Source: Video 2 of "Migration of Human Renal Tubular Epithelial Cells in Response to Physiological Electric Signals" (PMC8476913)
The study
The authors culture human renal epithelial cells (HK-2 and HEK-293) in thin chambers, pass direct current through them to apply electric fields of physiological size, film the cells by time-lapse, and measure the speed and direction of their movement. They also test signalling pathways and scratch wounds in HK-2 cells.

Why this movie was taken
It shows the second cell line, HEK-293, as sparse single cells or small groups on the dish base, exposed to 200 mV/mm. The image is greyscale and appears to be transmitted light; no fluorescent marker is described. It is a single panel. The printed arrow runs from + (anode, left) to - (cathode, right). The caption says the movie covers 6 h; the methods say one image every 5 min, but the file has about 119 distinct frames, so the exact interval is unsure. No clock or scale bar is visible in the frames supplied.

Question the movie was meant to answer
Do HEK-293 cells move during exposure to the field, and does their movement have any preferred direction relative to its poles?

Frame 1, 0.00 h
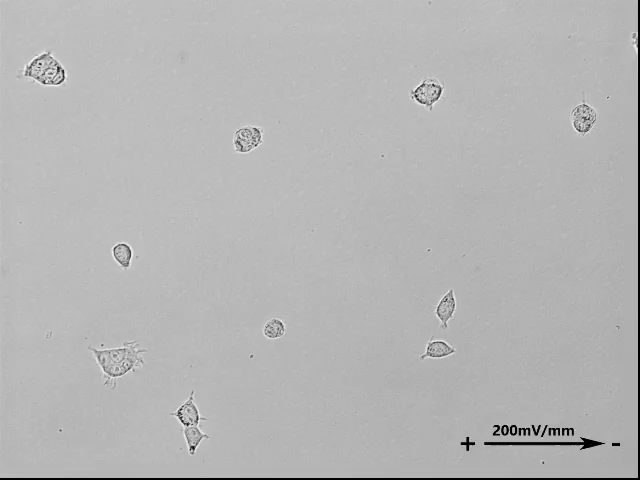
HEK-293 cells, a line from human embryonic kidney, are sitting on the dish base as isolated cells and small groups, so each can crawl with little guidance from neighbours. Such cells normally move by polymerising actin into protrusions at one edge, anchoring these through integrins, and pulling the rear in with actomyosin. Without a cue, the choice of front is largely random. In other cell types, a direct-current field biases that choice, probably by redistributing charged membrane proteins or shifting membrane potential unequally at the two ends, which then polarises signalling such as PI3K. The experiment asks whether 200 mV/mm makes these cells move, and toward the anode or the cathode.

At the start the population has no common polarity. Some cells are round and compact, suggesting weak spreading, while others are spindle-shaped or angular. The teardrop-shaped cell in the close-up tapers across the field axis rather than along it. The best-spread group, apparently several joined cells, bears spiky, filopodia- or retraction-fibre-like processes on several sides, with many facing the cathode; a still image cannot tell whether these are advancing or trailing. Two cells remain in contact end to end. Motility itself cannot be judged yet; these positions are the baseline.

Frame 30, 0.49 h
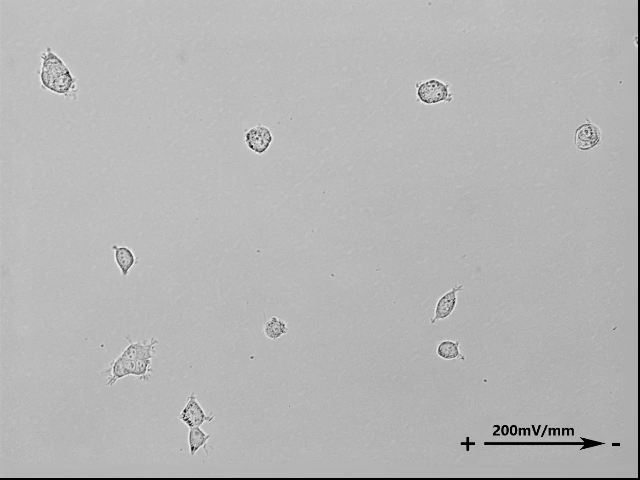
Within the first half hour, many of the HEK-293 cells begin to crawl, and most net displacement is toward the cathode. The spread group, the large cell or cluster nearest the anode, and several others shift by up to about half a cell width, while fixed marks on the dish base stay put, so this is not stage drift. The response is uneven: the small round cell, the teardrop cell and the spindle cell barely advance, and the round cell nearest the cathode moves mainly across the field.

Rear release does much of the work. The group keeps its long anode-side process until about 0.24 h, then loses it as the body shifts, while spiky processes persist and advance on its cathodal side, which now looks like its front. Other cells also lose anode-facing tails. Actomyosin contraction and adhesion release probably drive this, though no molecule is visible here. Polarity does not require elongation along the field: the cluster nearest the anode changes from longer along the field to longer across it while it moves, whereas the large upper cell stretches slightly along it. Without a no-field comparison, half an hour is still only suggestive.

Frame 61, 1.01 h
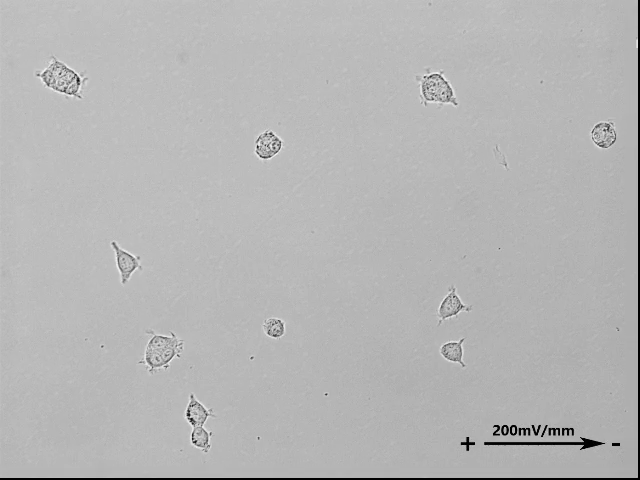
The cathodal bias persists through the first hour, and cells now differ in which step limits them. The joined group advances by roughly half its width. Its cathodal part moves ahead while a narrow anode-side rear stays anchored, stretching the group until about 0.74 h; within one frame that rear pulls in and the group becomes compact. The earlier loss of a process was therefore only partial release. Tension probably built until the rear adhesions failed, letting actomyosin pull the trailing cytoplasm forward.

The spindle cell and the teardrop cell instead repolarise first: each keeps its cross-field ends but grows a new cathode-facing point from its flank, so both turn triangular with little body movement. Local actin assembly there is the likely cause. The teardrop's lengthening tail suggests its rear is still gripping.

Spreading is not required: the round cell nearest the cathode gradually shifts about half a diameter cathodally, though weak adhesion leaves passive drift possible. The small round cell stays put.

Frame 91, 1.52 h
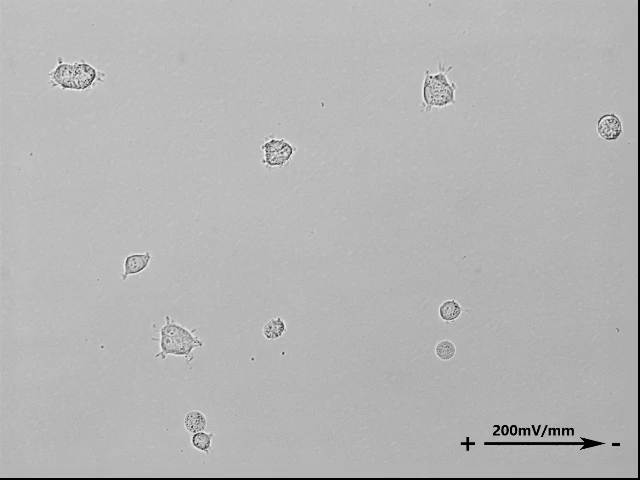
The cathodal bias holds, but polarity is proving reversible: some HEK-293 cells turn protrusion into travel while others let go and round up. The joined group and the cluster nearest the anode both advance cathodally. The cluster swings its long axis onto the field line and develops a waist, probably two cells rearranging rather than dividing. The long-tailed triangular cell on the anode side keeps its cathode-facing corner and shortens its tail, which disappears in the last interval as the cell becomes a short spindle, so rear release again follows front formation.

Three other cells lose their processes and become spheres: the lower of the two neighbours on the cathode side by about 1.26 h, the upper cell of the touching pair by 1.43 h, then the triangular upper neighbour by 1.52 h. That triangular cell's cathodal point therefore did not commit it to advance. Cortical contraction with adhesion loss, or mitotic rounding, could explain this; no furrow is visible yet. The small round cell sprouts spikes without net movement, so protrusion alone is insufficient.

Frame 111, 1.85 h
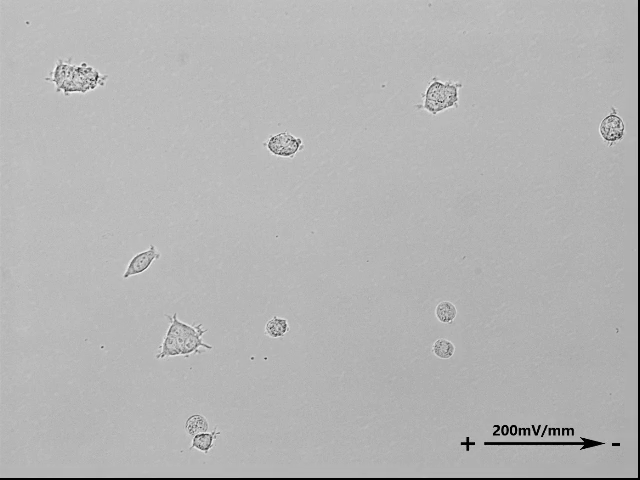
The cathodal bias now shows mainly in front formation, with less travel than before. The cell in the upper centre polarises most clearly: it narrows into an oval along the field, keeps a small cathode-facing process from about 1.69 h, and moves roughly a quarter of its width cathodally while also drifting across the field. The joined group loses most of its anode-side spikes and extends long ones toward the cathode, but its body follows only slightly, so protrusion is outpacing rear release. The spindle cell elongates obliquely and advances a little.

Others respond differently. The cluster nearest the anode ruffles its outline without net progress, the large upper cell or cluster retracts its long cross-field processes and moves mainly across the field, and the round cell nearest the cathode sprouts processes at both cross-field ends.

The upper round neighbour, which still had a small process at 1.52 h, is smooth by 1.63 h and slips slightly anodally. A faint central band around 1.69–1.74 h makes mitotic rounding more plausible, but no division is visible.

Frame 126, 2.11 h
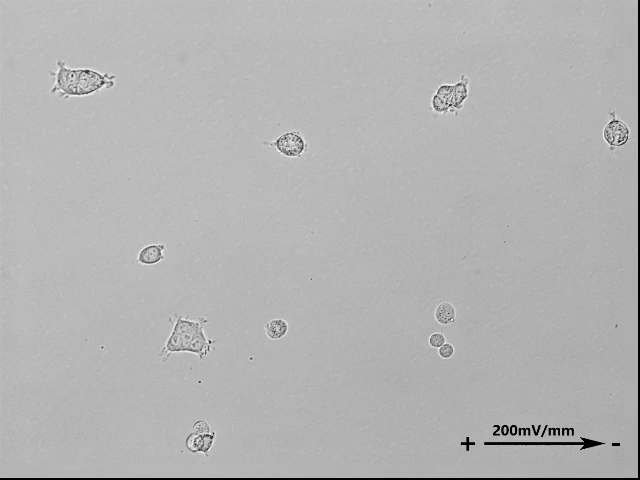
The HEK-293 cells are both dividing and crawling. The lower round neighbour splits into two smaller, equal-sized spheres by 1.94 h, and these then separate slightly. Its rounding at about 1.26 h was therefore mitotic, lasting some 40 minutes before an actomyosin ring presumably pinched it apart. The round member of the touching pair also appears to divide by 1.94 h, leaving two round bodies beside its angular partner. The upper round neighbour stays undivided.

Cathodal travel also picks up again. The spindle cell withdraws its anode-side tail abruptly between 1.99 and 2.02 h, becomes an oval farther toward the cathode, and by 2.11 h sprouts new processes mainly on that side. Its polarity bias thus outlasts loss of the old protrusions, or is quickly re-imposed by the field. The cluster nearest the anode tapers into a cathode-facing tip. The large upper cell or cluster pulls in its anode-side processes and shifts cathodally, while the upper-centre cell advances trailing a thin anodal tail, probably still anchored. The small round cell loses most spikes without moving.

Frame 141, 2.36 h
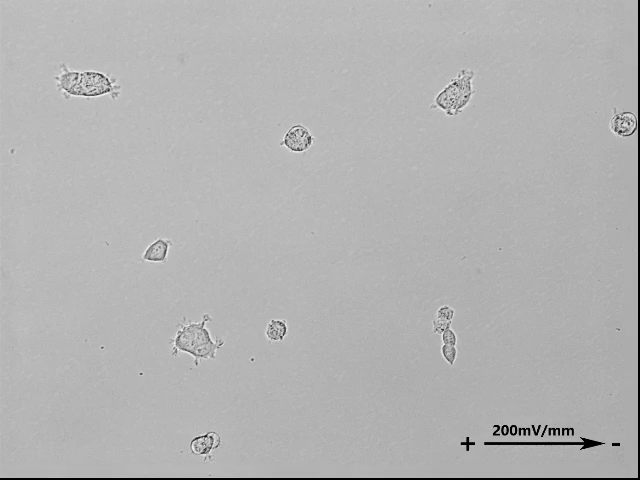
The HEK-293 cells complete another division while the cathodal bias persists. The upper round neighbour elongates across the field with a faint central band by 2.28 h and is two-lobed with a blebbed surface by 2.36 h. Its rounding was therefore mitotic, and the blebs probably reflect cortical contraction during cytokinesis. Below it, the two earlier daughters swing into line and change from spheres to tapered cells, re-spreading within half an hour of dividing and moving slightly cathodally.

In the touching group the two new daughters do not re-spread yet. One overlaps the anode side of the angular partner and the other swings round to its cathodal side, and both stay rounded, so this division stands even though the bodies now overlap.

Rear release again accompanies advance. The upper-centre cell abruptly loses its anodal tail by 2.19 h, rounds up and shifts cathodally; the joined group withdraws its long anode-side spikes as its body moves forward. The former spindle cell now has a broad cathodal side and pointed rear. The round cell nearest the cathode jumps cathodally after 2.33 h as one cross-field process disappears, suggesting sudden detachment. A boundary across the cluster nearest the anode supports two joined cells.

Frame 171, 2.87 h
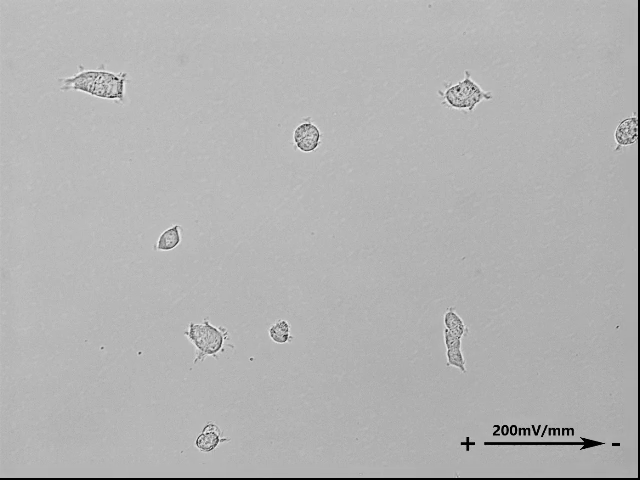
The HEK-293 cells keep crawling toward the cathode, with steady front-rear remodelling now replacing abrupt jumps. The cluster nearest the anode broadens into a blunt, spiky cathodal edge and narrows to an anodal tail, so protrusion and rear contraction are now segregated along the field. The large upper cell turns from an oblique shape toward the field line and pushes out a cathodal process by 2.78 h.

The former spindle cell rounds briefly at 2.44 h, then rebuilds a cathode-side tip and advances about half a cell length, drifting obliquely. The joined group and upper-centre cell also advance, the latter staying nearly round, so a long axis is not needed. Even the small round cell edges cathodally after 2.70 h.

The latest division finishes: by 2.44 h one daughter is a dark sphere and the other a paler one perched against the two older daughters, so four bodies share this column. The pale daughter, probably lying above the focal plane, shrinks from view and is wedged among its neighbours by 2.87 h as all re-spread. The chain lies across the field yet shifts cathodally, suggesting contact does not block the response. In the touching group, by contrast, a daughter on the angular partner still looks round near the end of the interval.

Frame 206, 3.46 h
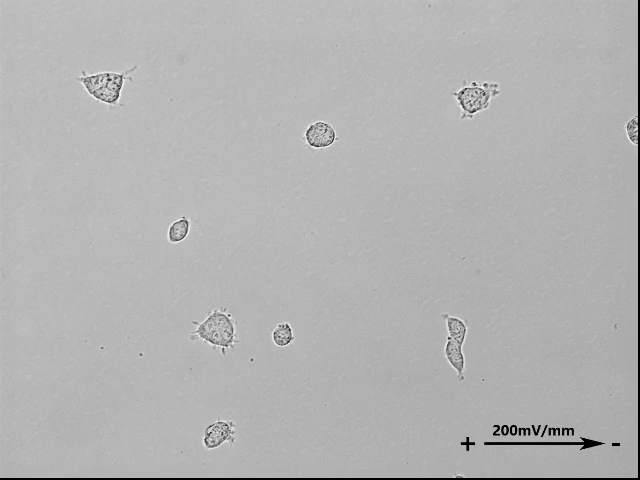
The HEK-293 cells still travel toward the cathode, and the former spindle cell shows how an anchored rear can gate that travel. Until 3.25 h it lengthens obliquely, gripping at its anodal end while a cathode-side tip extends, and its body barely moves. In the next image, at 3.29 h, both tips have withdrawn and the oval body has shifted cathodally, consistent with tension building until the rear adhesions failed.

The cluster nearest the anode instead shortens its anodal tail gradually as its broad front advances, becoming triangular. The joined group takes a similar shape and also drifts across the field. The upper-centre cell advances about half its width while nearly round, and the large upper cell concentrates knobby processes on its cathodal side.

The touching group compacts into one outline with cathodal spikes as its rounded daughters flatten against their partner. The post-mitotic chain also closes up: a gap opens between its cells at about 3.12 h and shuts, after which fewer bodies are distinct than the four seen after division. Overlap and tight apposition explain this, since the daughters had already separated. The chain makes little cathodal progress, weakening my suggestion that contact leaves the response intact.

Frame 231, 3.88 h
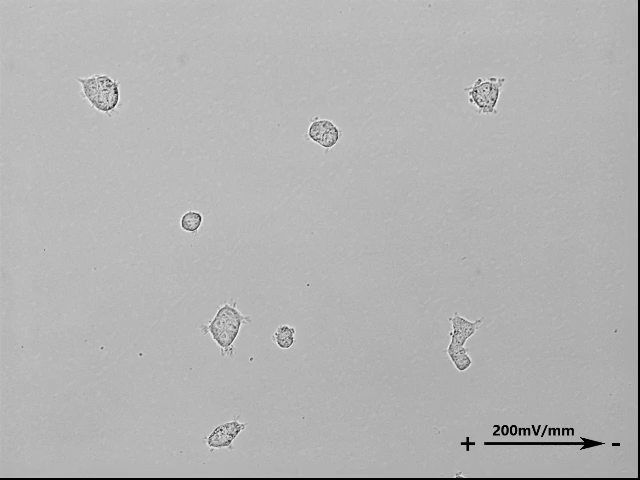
The HEK-293 cells keep their cathodal bias, but a front is not permanent. The cluster nearest the anode pulls its cathodal corner back between 3.52 and 3.59 h, leaving only a thin tether to the distal end of its long process, which stays in place ahead of it. The outer tip therefore seems to keep its grip while the cell body withdraws from it, so weak support at the base of the process or strong pull from the still-anchored anodal tail is likelier than loss of the tip adhesion. The body then rounds, slips slightly toward the anode and shifts mostly across the field.

The former spindle cell shows the productive sequence: its tapered rear shortens gradually while small spikes persist at its cathodal tip, and it becomes nearly round about half a cell length farther toward the cathode. The joined group rounds off its anode-side corner and advances while elongating across the field. The large upper cell and the touching group also advance, and the round cell nearest the cathode leaves the view on that side.

In the post-mitotic chain, the upper cell grows a cathode-facing corner by 3.81 h, then the lower loses its tail. Contact therefore does not prevent polarisation, though travel remains small. The small round cell sprouts spikes but stays put.

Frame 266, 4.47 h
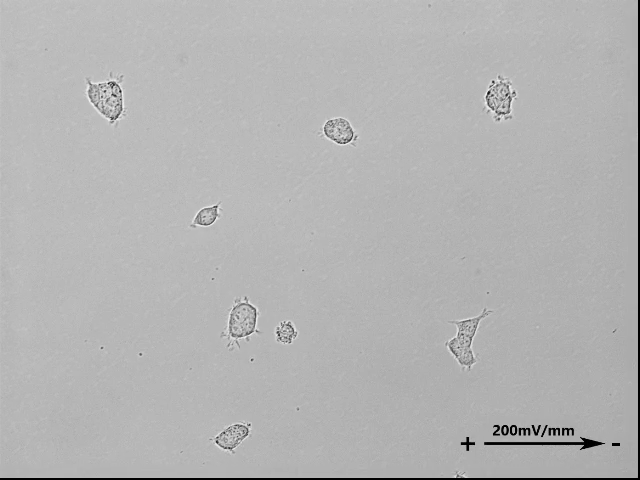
The HEK-293 cells still migrate cathodally, and the former spindle cell repeats its cycle from a nearly round state: front first, faster travel later. A small process appears on its cathode-facing shoulder by 3.98 h and sharpens into a tip while the body only creeps. After 4.26 h the cell becomes a spindle with a gripping anodal tail, and its advance quickens. Rebuilding the front on the same side suggests that the field cue acts continually, although retained internal polarity could do the same.

The joined group loses its long anode-side spikes by 4.26 h and advances by about half its width despite standing across the field. The upper-centre cell likewise drops a short anodal tail and moves on, and the large upper cell and touching group each gain a fraction of their width. The cluster nearest the anode gains little, re-extending an anodal corner by 4.37 h.

The post-mitotic chain straightens, then shows three lobes, so at least one of its cells remains hidden by close packing. Its upper cell sends a long cathodal process, but the chain hardly moves, perhaps because its neighbours anchor it. The small round cell stays almost in place, its surface now covered by dense bead-like bumps that could be blebs rather than adhesive spikes.

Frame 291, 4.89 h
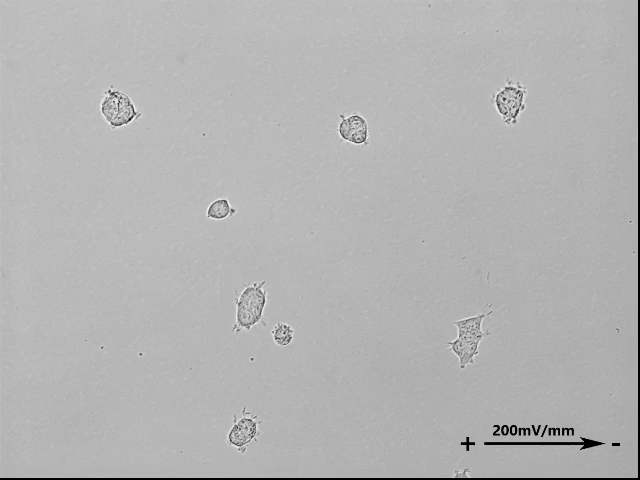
The HEK-293 cells keep travelling toward the cathode, and the former spindle cell shows how a front can be steered. After its tail briefly shortens by 4.69 h, it stretches again and by 4.82 h its leading end forks, with one branch pointing across the field and the other toward the cathode. By 4.89 h the tail and cross-field branch have withdrawn, the cathodal one remains, and the body has rounded and advanced. The field probably favours one of two competing protrusions, though one such choice could be chance.

Rear release also pays off elsewhere. The cluster nearest the anode loses its anodal corner by 4.69 h, rounds and regains ground, while its internal boundary sharpens. The upper-centre body trails a thin tail until 4.82 h, then drops it. Internal boundaries now suggest it is a tight group rather than the single cell I described.

The joined group advances obliquely. The post-mitotic chain fills its waist and its long cathodal process thins, with little travel. The small round cell shifts slightly anodally, so the response is not universal.

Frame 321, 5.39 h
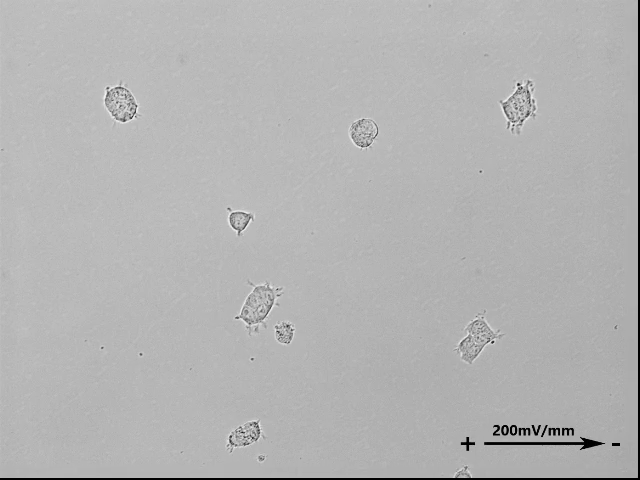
The HEK-293 cells keep a modest cathodal drift, and the former spindle cell shows that the field biases its steering without fixing it. A small process on its cathodal flank and withdrawal of the anodal rear carry it forward until 5.14 h. It then nearly rounds up, grows spikes on a cross-field side from 5.22 h, and travels mainly that way before becoming triangular with three points. New local protrusions can probably compete with the field cue until one wins.

The post-mitotic chain loses its long cathodal process by 4.97 h without being pulled forward, so that extension gave little lasting traction. It then regains a waist, builds a shorter cathodal corner and advances slightly. The joined group tilts, concentrating spikes on its leading end.

The upper-centre group also advances, becoming a smooth sphere by 5.31 h as its internal boundaries fade; compaction, overlap or mitotic rounding could explain this. The cluster nearest the anode and the small round cell barely advance.

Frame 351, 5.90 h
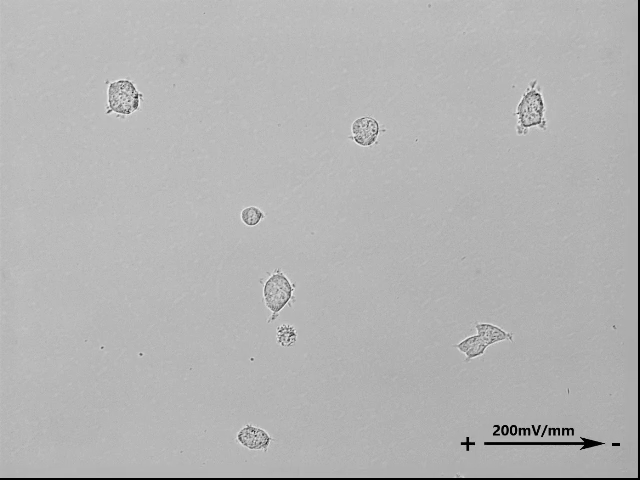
At the end of the exposure, the HEK-293 cells still favour the cathode, mainly by releasing anode-side attachments. The former spindle cell resolves its three-way contest: the anode-side point withdraws by 5.56 h, the cross-field one by 5.73 h, and the cell rounds about half a diameter farther cathodally, keeping only a small process there. Its earlier cross-field detour was therefore temporary.

The joined group drops its anode-side corner and advances obliquely by about half its width, now trailing a cross-field tail. The large upper cell also loses its anodal corner and moves on. The post-mitotic chain swings toward the field line as its upper cell extends cathodally while the anodal end holds, so it stretches more than it travels.

The upper-centre sphere regains short processes without dividing, making mitotic rounding less likely. The small round cell bristles almost in place. Overall, these cells move with a cathodal bias, though unevenly; a no-field comparison is needed to attribute it to the field.

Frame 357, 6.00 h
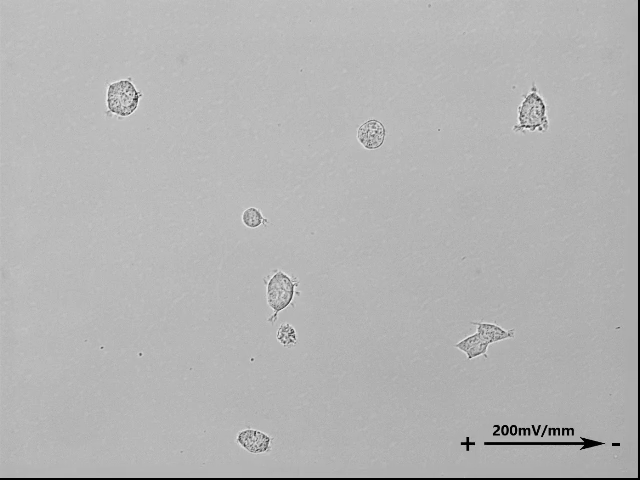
The HEK-293 cells finish the exposure still building fronts and releasing rears with a cathodal bias, all within a single step between 5.95 and 5.98 h. The former spindle cell, nearly round after its last advance, turns the small process on its cathodal side into a short, branched one while its body barely moves. Front formation again precedes travel, probably through local actin assembly.

The upper-centre group loses its short processes on both sides, becomes smooth and shifts about a fifth of its diameter cathodally, consistent with adhesions letting go. Since it has smoothed again, mitotic rounding cannot be dismissed as readily as I suggested, though no division is visible. The joined group's body edges cathodally while its cross-field tail holds.

The post-mitotic chain sharpens several points, including an anode-facing one, without net progress, and the small round cell bristles in place. The field therefore appears to bias where protrusions succeed, without imposing one polarity on every cell.

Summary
HEK-293 cells crawl by extending a front, gripping the dish and then pulling in the rear; here those steps are biased toward the cathode. At 0.00 h they have no common polarity. By 0.49 h many shift cathodally, and the bias continues to 6.00 h in unequal bursts. The cell that starts as a teardrop shows the cycle best: it builds cathode-facing tips, stretches while its anodal end grips, then rounds up and advances when the rear releases (3.25–3.29 and 4.82–4.89 h). Actin assembly and actomyosin contraction probably drive this, but neither is visible. Fronts are reversible: the cluster nearest the anode pulls back from one at 3.52–3.59 h, leaving a tether to its tip, and the teardrop-derived cell detours across the field after 5.22 h. Three divisions interrupt travel. The lower cathode-side neighbour and one member of the touching pair split by 1.94 h, and the upper neighbour becomes two-lobed by 2.36 h; the re-spread neighbours form a chain that advances only modestly. The small round cell bristles almost in place.

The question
Yes, HEK-293 cells move, and they prefer the cathode. Comparing 0.00, 1.85, 2.87, 4.89 and 6.00 h, the joined group advances about three of its widths, the upper-centre group about four diameters and the teardrop-derived cell several cell widths. The touching group also ends well over one width closer to the cathode. The cathode-side round cell leaves the view on that side. The chain advances less, and the small round cell only about half a diameter. Fixed marks stay put, and the two cathode-side neighbours slip slightly toward the anode while mitotically rounded, arguing against stage drift or simple cathodal flow. The movie answers clearly on movement and direction, but only partly on cause: few cells, no field-free control and no reversed field.

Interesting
First, the small round cell makes spikes or bumps for hours with little travel, while the nearly round upper-centre group moves far. Adhesion or traction, rather than protrusion or elongation, may limit the response; later blebbing or poor health could also explain the small cell. Confidence is low to moderate. Traction-force and paxillin imaging on different matrix densities, with a viability dye, would test it.

Second, the two cathode-side neighbours stop advancing while rounded. Mitosis may suspend the response: in HeLa cells, mitotic integrins fail to reinforce matrix adhesion through actomyosin (PMC10104879). Four daughter bodies are briefly distinct, then pack into a chain that moves cathodally by less than half the joined group's distance over the same period. Contact may hold them back, but the touching group also divides and then travels somewhat farther. The pause is fairly certain, its causes are not. Nuclear and membrane labels, with tracking of isolated and touching daughters, would separate these effects.

Third, the joined group, with about four nuclei visible at the start, travels farthest, often standing across the field. Contacts might pool traction or share polarity, yet the single teardrop-derived cell is not far behind and the cluster nearest the anode lags. In mouse skin monolayers, strong E-cadherin adhesion instead resists electrical steering (PMC8307614). Confidence is low with so few groups; compare singles and groups of known size, with and without E-cadherin or N-cadherin blockade.

